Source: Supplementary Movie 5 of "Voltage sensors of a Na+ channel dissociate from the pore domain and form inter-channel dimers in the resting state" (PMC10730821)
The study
The authors put NavAb, a bacterial voltage-gated sodium channel from Arcobacter butzleri, into a DMPC lipid bilayer on mica and image single channels by high-speed atomic force microscopy (HS-AFM). They compare constructs with different voltage dependence. Each channel is a homotetramer with a central pore domain (PD) and four voltage sensor domains (VSDs).

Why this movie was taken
It shows the E32Q/N49K double mutant, which is mostly in the resting state at 0 mV. The channel is held by a C-terminal His-tag, extracellular side up. No fluorescent marker; the image is surface topography, brighter normally meaning higher. In the paper, four particles in a square are the tetrameric PD. Single panel, clock 0.0 to 10.1 s, about 0.1 s per frame; scale bar 5 nm.

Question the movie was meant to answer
How are the parts of this channel arranged, and how do they move over time?

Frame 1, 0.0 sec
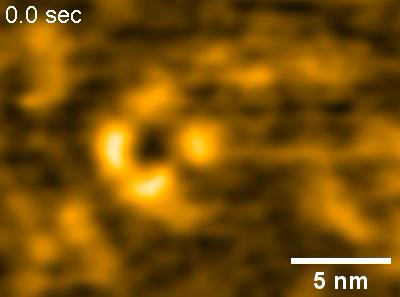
This is a single NavAb sodium channel seen from its extracellular side. Its four identical subunits each give S5–S6 helices to a shared central pore domain, and an S1–S4 bundle forms a voltage sensor at the periphery. In the known structures the sensors pack around the pore. Depolarization drives the positively charged S4 helix outward, and the S4–S5 linker passes that movement to the gate on the intracellular side. E32Q/N49K shifts activation so that the sensors mostly rest at 0 mV, and the membrane here has no imposed voltage. The experiment therefore asks how resting sensors sit around the pore, and whether they stay there.

At the start the pore domain is assembled: four protrusions, neighbours roughly 2.5–3.5 nm apart, surround a central depression that fits the outer vestibule. The depression does not report whether the gate is open. The subunits stand unequally high, the fourth being lowest, which could reflect tilt, subunit motion or uneven tip contact. I see no symmetric ring of four sensors docked outside them. Lower, diffuse patches lie nanometres away, and some may be sensors that are displaced or too mobile to resolve, but lipid or scan noise could look similar. Only their behaviour over time can separate these.

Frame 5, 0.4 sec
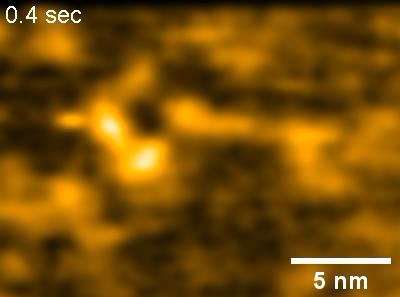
The pore domain holds together as a tetramer while everything around it is far less ordered. Its four subunits keep their spacing around the central depression throughout, as expected for S5–S6 helices packed tightly against one another. The same two neighbouring subunits stay highest. The subunit that was third in height reads lower after the first image, and the fourth varies. A persistent tilt probably contributes more to this asymmetry than independent subunit motion.

Outside the pore, low patches change shape from scan to scan but recur in roughly the same sectors, about 5–10 nm from the pore centre. Random noise should not return so consistently, so some are probably voltage sensors detached from the pore and moving within reach of their flexible S4–S5 linkers. I cannot count four or see a linker; the streak from one subunit lies along the scan direction and may be a tip effect. The shift of the whole scene is drift, not channel diffusion.

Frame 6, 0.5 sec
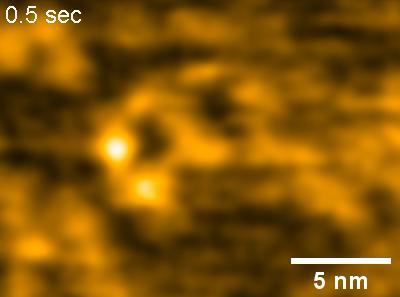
The pore domain stays intact. Its four subunits move together by about 1.3 nm, their spacing barely changing, and the low patches shift with them, so this is drift of the scene rather than a change in the channel. The two tallest subunits swap rank slightly, which is no more than the usual flicker. The rim between the two lower subunits looks more continuous, possibly because the tip followed it better.

Measured from the pore centre, a patch beyond those two lower subunits keeps its place about 5.5 nm out, and others hold their sectors at similar or greater distances. Free lipids should rearrange far faster than 0.1 s, so persistent patches favour protein, probably displaced voltage sensors, though neither their identity nor number is established. A ridge again runs outward from one subunit, but it lies along the scan direction, and the S4–S5 linker is on the intracellular side, so it is unlikely to be the linker itself.

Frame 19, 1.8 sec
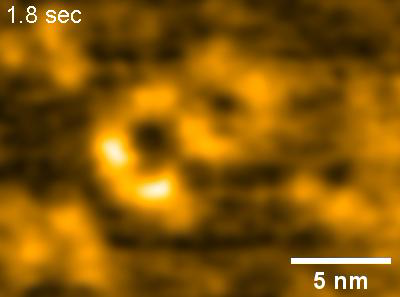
The pore domain stays a stable tetramer over these 1.3 s, with its four subunits still about 3 nm apart around the vestibule and the same two highest, while the material outside it keeps remodelling. Around 1.4 s the ring is especially complete, so the dimmer subunits remain in place even when the tip traces them poorly.

The patch beyond the two lower subunits strengthens the case for a detached voltage sensor. It stays in its sector, wandering about 5–6 nm from the pore axis, fades into a thin arc near 1.2 s, then returns as a compact protrusion roughly 2 nm wide by 1.6 s. That width suits an S1–S4 bundle, and a low gap separates it from the pore. Its shape changes probably reflect tilting or motion faster than the scan.

Patches about 8–10 nm out also recur, but at that distance they could belong to a neighbouring channel. The outward ridge seen earlier is gone, supporting a tip effect.

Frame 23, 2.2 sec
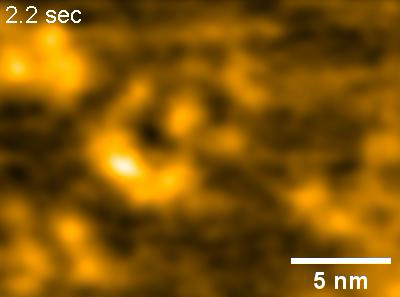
The pore domain stays tetrameric but now appears turned by roughly 20°, mostly between 2.0 and 2.1 s. All four protrusions shift the same way, while the low patches about 5–7 nm out keep their bearings to within several degrees. The pore therefore seems to swivel inside its surroundings, perhaps on its His-tag anchor, although the ring is slightly distorted and uneven tip tracing may contribute.

Its edge facing the suspected sensor also looks less compact. The lower subunit there was an elongated lobe at 1.8 s and looks double by 2.0 s. By 2.1–2.2 s a separate patch stands about 4 nm from the pore axis and some 2.5 nm from the subunit. A voltage sensor may have moved off the pore's side, or one already there may only now be resolved, because the subunit has turned away from it. The more distant sensor candidate is still near 5.5 nm in the same scans, so this looks like a second element.

One of the two tall subunits reads lower, within its usual flicker. On the opposite side, patches stand in every scan; only the height of one jumps in the last.

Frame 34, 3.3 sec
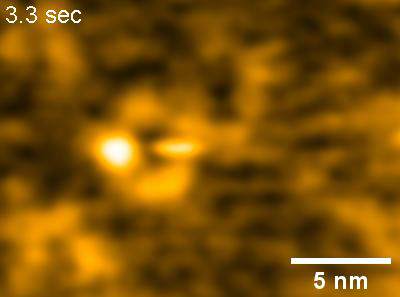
The pore domain remains a closed tetrameric ring, clearest around 2.8–2.9 s. The earlier turn of about 20° relaxes to within 10° of the starting orientation at 2.5–2.7 s, then builds again to 10–20° from 2.8 s. All four protrusions shift alike while the outer patches keep their bearings, so a repeated swivel of the pore is likelier than chance tracing, although single scans still vary.

The nearer sensor candidate, about 4 nm from the pore axis, is separate at 2.4 s, merges with the adjacent pore subunit at 2.6 s, is lost at 2.8 s and returns at 2.9 s. It merges while the pore is turned back, so the subunit's position may help decide whether this element can be resolved. Its recurrence supports real protein, probably a voltage sensor close to the pore's flank.

The farther candidate also persists, roughly 5–6.5 nm out, with two lobes at 2.8 and 3.1 s. Inner and outer patches stand together at 2.4, 3.0 and 3.3 s, so they are more likely two elements than one sensor swapping places. The thin bright streak on one subunit at 3.3 s is probably a tip effect.

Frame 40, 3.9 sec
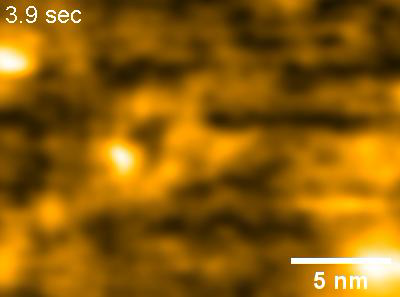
The pore domain keeps its tetrameric ring, clearest at 3.5–3.6 s, and stays turned by about 10–20° from its first orientation, so the turn is now lasting rather than a brief wobble. The patches around it have not turned with it.

The outer sensor candidate stays mobile: between 3.4 and 3.7 s it lies 5.5–6.5 nm from the pore axis, gains a side lobe at 3.6 s, and is compact and clearly separate from the pore at 3.7 s. The inner element is present in the same scans as low material about 4–4.3 nm out, and stands higher at 3.9 s as the outer patch fades. Since both are seen together through 3.8 s, this is probably two elements changing height, not one sensor travelling between two places.

On the opposite flank, patches persist throughout, roughly 5.5–7 nm out, as they have since the first scans. That makes a second sensor there plausible, although a neighbour's protein remains possible.

The last scan is weak evidence. Tall objects appear abruptly at the edges, perhaps passing protein or tip disturbance, just as the pore looks distorted, so I would not read this as subunits separating.

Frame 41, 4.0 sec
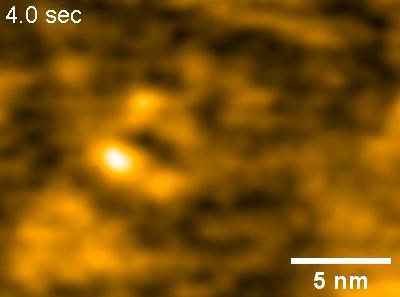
The pore domain reads as a coherent tetramer again, so the distortion at 3.9 s was not its subunits separating. The four protrusions are back at roughly 2.5–3.2 nm spacing around a clear central depression, just as the tall objects at the edges vanish. Reassembly of a dissociated tetramer within one scan is implausible; disturbed tip tracing or a brief tilt is likelier. One subunit still dominates in height and the one facing the inner sensor candidate is faint, within the usual variation.

That inner candidate, about 4 nm from the pore axis at 3.9 s, is no longer distinct, and no compact outer patch replaces it. This sensor, if it is one, has probably moved too fast or sunk too low to trace, so this scan does not support an outward swap. On the opposite flank, raised material spreads broadly about 5.5–7.5 nm out. This fits the second sensor candidate recurring, but its breadth could also mean rapid motion or a neighbour's protein.

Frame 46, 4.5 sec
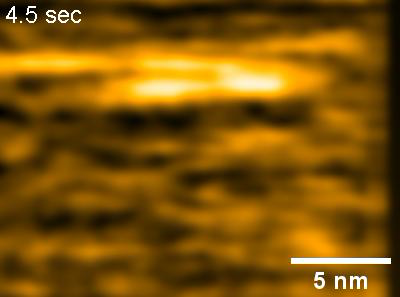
Until 4.4 s the pore domain remains a coherent tetramer, so the resting channel keeps a stable core beside mobile surroundings. The ring is clear at 4.2–4.3 s; two subunits facing the suspected sensor fade by 4.4 s, within their usual variation.

The sensor candidates are not lost, as they seemed at 4.0 s. At 4.1 s two low patches stand about 4 nm from the pore axis in different directions, with a third near 5.3 nm. A compact one is near 5.8 nm at 4.2 s, and a broad one near 4.4 nm at 4.3 s. Because these lie in different directions from the pore, they do not trace one sensor moving in and out; several mobile elements fit better, though motion during a scan could also split one sensor. On the opposite flank, patches recur near 5 and 6–7 nm, strengthening the second sensor candidate.

At 4.5 s nothing of the channel is recognisable: long ridges run along the scan direction across everything. This is probably a tip disturbance or passing material, so it says nothing about subunit dissociation.

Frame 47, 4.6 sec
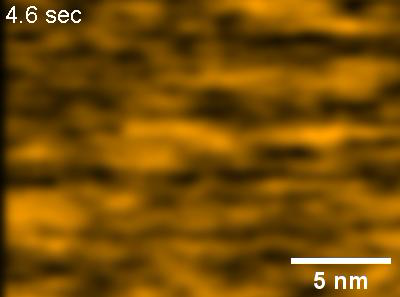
The channel still cannot be read, so this interval says nothing about how its pore or sensors moved. The very tall ridges of 4.5 s have gone, which fits a passing object or a brief tip disturbance. However, no four-protrusion ring around a vestibule has returned: only low, streaky relief remains, elongated along the scan direction. A broad raised area near mid-field lacks the pore domain's square arrangement, and I would not call it a pore or a sensor.

The empty image margin has also switched sides, so the scene was realigned, by at least about 0.6 nm. The low relief does not reproduce the earlier arrangement of patches, so the sensor candidates cannot be followed in this scan.

The tetramer is probably intact but poorly traced, since its S5–S6 helices pack tightly and it recovered after the distortion at 3.9 s. The tip could instead have pushed the channel aside or lost close contact with the membrane. Only the ring's return, with similar spacing and flanking patches, would favour the same intact channel.

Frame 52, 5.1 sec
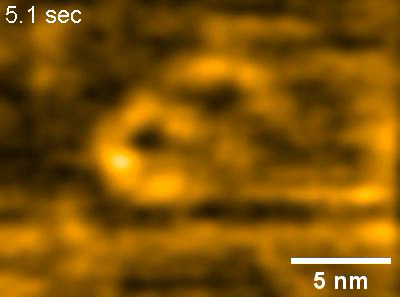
The pore domain returns as a tetramer, which favours the same channel having survived the disturbance with its S5–S6 core intact. One subunit is traceable by 4.7 s, a faint ring forms behind it at 4.8–5.0 s, and by 5.1 s four protrusions, about 2.2–3.2 nm apart, again enclose a deep vestibule. This gradual recovery probably reflects the tip regaining good contact rather than subunits reassembling. One subunit stays tallest throughout, consistent with a tilt.

The surroundings return as well. From 4.8 s the low patches lie in the same directions and at the same distances from the pore as before the disturbance, so this is very probably the same channel among the same neighbours. One recurs about 5.5–6.5 nm from the pore axis. Another, on roughly the opposite side, is broad near 6 nm at 4.9–5.0 s, then becomes a curved ridge 5–6 nm out at 5.1 s, with a low gap between it and the pore. They remain plausible detached, mobile voltage sensors. The long ridge beside the pore follows the scan direction and is not evidence of a linker.

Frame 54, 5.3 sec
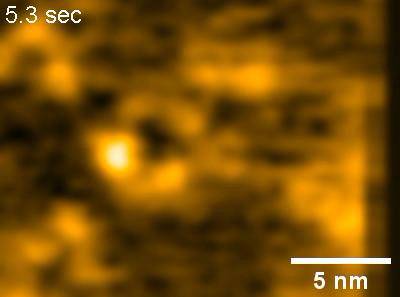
The pore domain has settled back into a well-traced tetramer after the disturbance, while the protein around it stays loose. At 5.3 s its four subunits enclose the vestibule at 2.6–3.0 nm spacing, more evenly than at 5.1 s. The same subunit stays tallest, so the channel probably remains tilted. The long ridge beside the pore has gone, confirming it as a scan artefact.

Sensor candidates now occupy several sectors. One holds its place about 6 nm from the pore axis in all three scans. A second, on the same side of the channel and nearly as far out, sharpens from 5.2 s, though it belongs to a wider arc that could be a neighbour's. On the opposite flank, the curved ridge weakens at 5.2 s as a compact patch stands next to it, about 4.5 nm out; by 5.3 s that patch is faint and an elongated one, 4–6 nm out, is the stronger. Both are present in both scans with their relative heights reversed, so two elements resolved alternately fit better than one sensor moving between them. All four sectors thus hold a patch at 5.2 and 5.3 s, the inner one weakly, which makes four detached sensors conceivable.

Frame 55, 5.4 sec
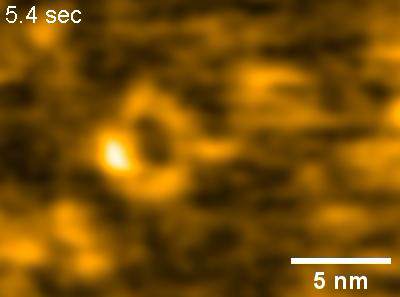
The pore domain stays a closed tetramer while the loose elements around it shift again. Its rim is now nearly continuous around the vestibule, though stretched (neighbours 2.4–3.6 nm apart). Since the stretch appears in one scan, it probably reflects uneven tracing or wobble rather than a gate movement, and the same subunit remains tallest.

On the flank opposite the steady candidate, the elongated patch that lay 4–6 nm out is now broader and centred near 6.3 nm, while a compact patch sharpens about 3.3 nm from the pore axis, where only a faint rise stood before. That is close to where a docked voltage sensor would sit. One sensor may be moving outward as another settles against the pore, but the inner patch is drawn out along the scan direction and needs to recur.

The steady candidate remains at 5.7 nm, joined by a side lobe farther out. Its neighbour on that side, at 5.7 nm before, has faded, so the case for it as another sensor is weaker than I suggested at 5.3 s.

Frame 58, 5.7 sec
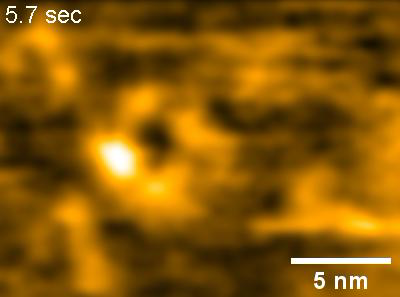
The pore domain stays tetrameric while the loose material around it occupies more sectors. Its elongated vestibule becomes rounder by 5.6–5.7 s, but subunit spacing remains uneven (about 2.4–3.6 nm), so I would not infer gating. The tallest subunit still dominates, consistent with tilt.

The inner patch recurs as a compact protrusion about 3.7 nm from the pore axis at 5.5 s, so it was not just a one-scan streak. By 5.6–5.7 s it spreads into low material touching two subunits, probably a voltage sensor moving loosely along the pore's flank rather than docking. Farther out in the neighbouring sector, the raised patch fades at 5.5 s, then returns as an arc near 5.7 nm.

The steady candidate stays 5.6–6 nm out, though blurred at 5.6 s. The neighbour I downgraded at 5.4 s is back near 5.7–6 nm in all three scans, restoring its case. Four sectors thus hold candidates, tentatively matching four sensors, but a nearby channel could contribute some.

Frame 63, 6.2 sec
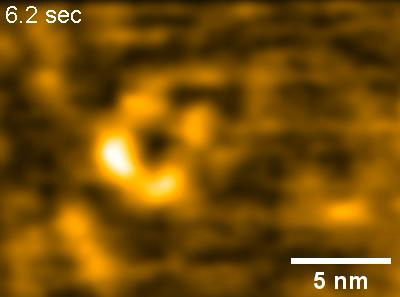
The pore domain stays a stable tetramer, while the four surrounding sectors differ in how mobile their material is. Its vestibule is open to the tip in every scan, and at 6.2 s neighbouring subunits stand about 2.7–3.5 nm apart. A brilliant streak crosses one subunit at 6.1 s only, along the scan direction, so it is a tip effect. The same subunit remains tallest.

The inner element looks most dynamic: it is compact near 4 nm from the pore axis at 5.9 s, but only streaky or faint in the other scans. In the neighbouring sector, the patch is compact about 6 nm out at 5.9 s, is lost at 6.0 s, returns as an arc at 6.1 s and fades again. This fits detached voltage sensors moving faster than the scan, or tilting below the tip's reach.

The steady candidate persists 5.5–6 nm out with material beyond it; its neighbour drifts to about 7.4 nm, then back to 6.4 nm. Patches 8–10 nm away may belong to another channel, so four sensors remain a tentative count.

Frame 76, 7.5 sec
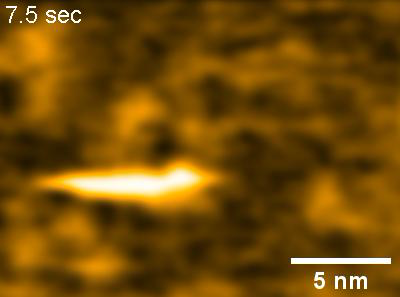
The pore domain remains a tetramer but swings back towards its starting orientation, while the suspected sensors stay outside it. Its four protrusions, still turned by about 12–18° at 6.2–6.5 s, lie within about 8° of the first scans from 6.6 to 7.2 s. All four shift together, subunit spacing hardly changes, and the steady sensor candidate keeps its direction, 5–6.5 nm from the pore axis. The pore can therefore probably swivel without carrying that sensor along, as a flexible connection would allow. At 7.3 s the square looks turned again by 25–30°, but this has more than halved one scan later, so it may be uneven tracing.

The inner element appears as a lobe about 4 nm out at 6.4 s. Two scans later a broad arc occupies the neighbouring sector near 6 nm, probably a sensor too mobile to trace compactly. The steady candidate's neighbour recurs about 6.5 nm out.

At 7.5 s a bright streak about 9 nm long hides two subunits. It follows the scan direction, so it is probably a tip disturbance or passing material, not subunits separating; the vestibule and part of the rim remain beside it.

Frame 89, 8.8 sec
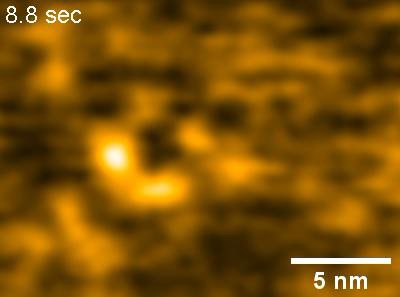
The pore domain recovers at once as the same tetramer, so the 7.5 s streak was a disturbance, not subunit loss. Its four subunits surround the vestibule again at 7.6 s, and stand about 2.8–3.2 nm apart at 8.8 s. From 7.7 s the ring lies within about 8° of its orientation at the start of the movie, so the turn at 7.3 s did not last and the pore is not rotating continuously. Two neighbouring subunits stay tallest, consistent with a lasting tilt.

The suspected voltage sensors remain looser than the pore. The persistent candidate beside the tall subunits changes from broad at 7.9 s to compact at 8.4 s and elongated at 8.8 s, staying about 5.5–6.6 nm from the pore axis. Its neighbour comes and goes near 6 nm. On the opposite flank, a diffuse shoulder at 7.9 s is lost, then a compact patch appears about 4 nm out at 8.8 s. This is probably the inner sensor becoming traceable again, though its tail follows the scan direction, and in that scan low patches occupy all four sectors.

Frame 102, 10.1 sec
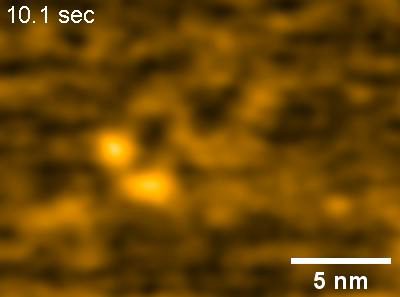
The pore domain ends the movie as the tetramer it began as, while the suspected voltage sensors never settle into a docked ring. Its rim closes fully around the vestibule at 9.0–9.2 s and resolves into four protrusions at 9.4–9.7 s. By 10.1 s the two tall subunits stand apart, about 2.6 nm from each other, and the other two are faint. That lies within earlier variation, so it probably reflects tilt and tracing.

The persistent candidate is elongated near 6.4 nm at 9.0 s, diffuse at 9.2 s, compact near 5.1 nm at 9.7 s, and broad again. Its neighbour recurs about 6 nm out. At 9.7 s a compact patch 5.3 nm out on the opposite flank gives the closest approach to four occupied sectors, but the inner element there is only a scan-direction streak. By 10.1 s low material touches that side of the pore.

Overall, this fits a rigid S5–S6 core with loosely tethered sensors. Linking that looseness to the resting state requires comparison with the other constructs.

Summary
NavAb's pore domain, built from S5–S6 helices of four subunits, stayed a stable tetramer while looser protein around it kept changing height and shape. Four protrusions about 2.5–3.5 nm apart surround the outer vestibule at 0.0 s and in most scans. Low patches, probably S1–S4 voltage sensors, recur in fixed directions about 5–7 nm from the pore axis, with an inner one near 4 nm resolved mainly from 2.1 s. Their heights are nearly unrelated from one scan to the next, so they move, or are traced, faster than the scan can follow.

The pore itself turned by about 15–20° relative to these patches, first at 1.9–2.4 s, then from 2.8 to 6.5 s, returning near its starting orientation by 6.6 s. The channel was unreadable at 4.5–4.6 s, probably through tip disturbance or passing material. Ring and surroundings then returned in the same arrangement, so it is the same channel. By 10.1 s the sensors had not formed a docked ring. Depolarization normally drives S4 outward, and its linker passes that movement to the gate; the movie shows neither S4 nor gate.

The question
Partly answered. The pore's arrangement is clear: a tetramer around a vestibule, best seen at 2.8–2.9, 5.3, 7.3 and 9.4–9.7 s. The sensors are less certain. Patches separated from the pore recur in sectors that stand clear of empty sectors between them, which supports detached sensors. Patches occupy four sectors together in some scans (2.1–2.2, 2.4, 5.2–5.3, 5.6, 5.9, 8.8, 9.7 s), the inner one often weakly. A further site 8–10 nm out is as persistent, so there are more sites than sensors: a neighbouring channel may supply some, or one sensor may show two lobes. Inner and outer patches on one flank show no sign of alternating, so one sensor moving between them is not supported. No linker was seen. The wild-type and N49K movies end about 5 nm from the pore axis, so they cannot show whether resting sensors detach more; that needs wide-field comparison. Absolute speeds also depend on the uncertain frame rate.

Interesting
First, the pore's turn is shared by all four protrusions while the surrounding patches stay within about 2°, which argues against image distortion. The wild-type and N49K pores drift by no more than about 6°. Flexible linkers could allow such swivelling. Confidence is moderate for the turn, low for its cause; linker-stiffening mutations or crosslinks would test it.

Second, the inner element is resolved in 24 of 38 scans with the pore turned, but in 13 of 58 otherwise. The neighbouring subunit turns away from it, so this element may be present more often than it is seen, close to where a docked sensor would sit. Confidence is low to moderate; tagging one sensor per tetramer would test this.

Third, two neighbouring subunits stay tallest from 0.0 to 10.1 s. The channel probably tilts on its His-tag anchor, although uneven sensor contacts could distort it. The N49K pore shows a similar lasting asymmetry, so it need not be special to this mutant. Rotating the scan direction, changing the anchor and imaging a pore-only construct would separate the causes.

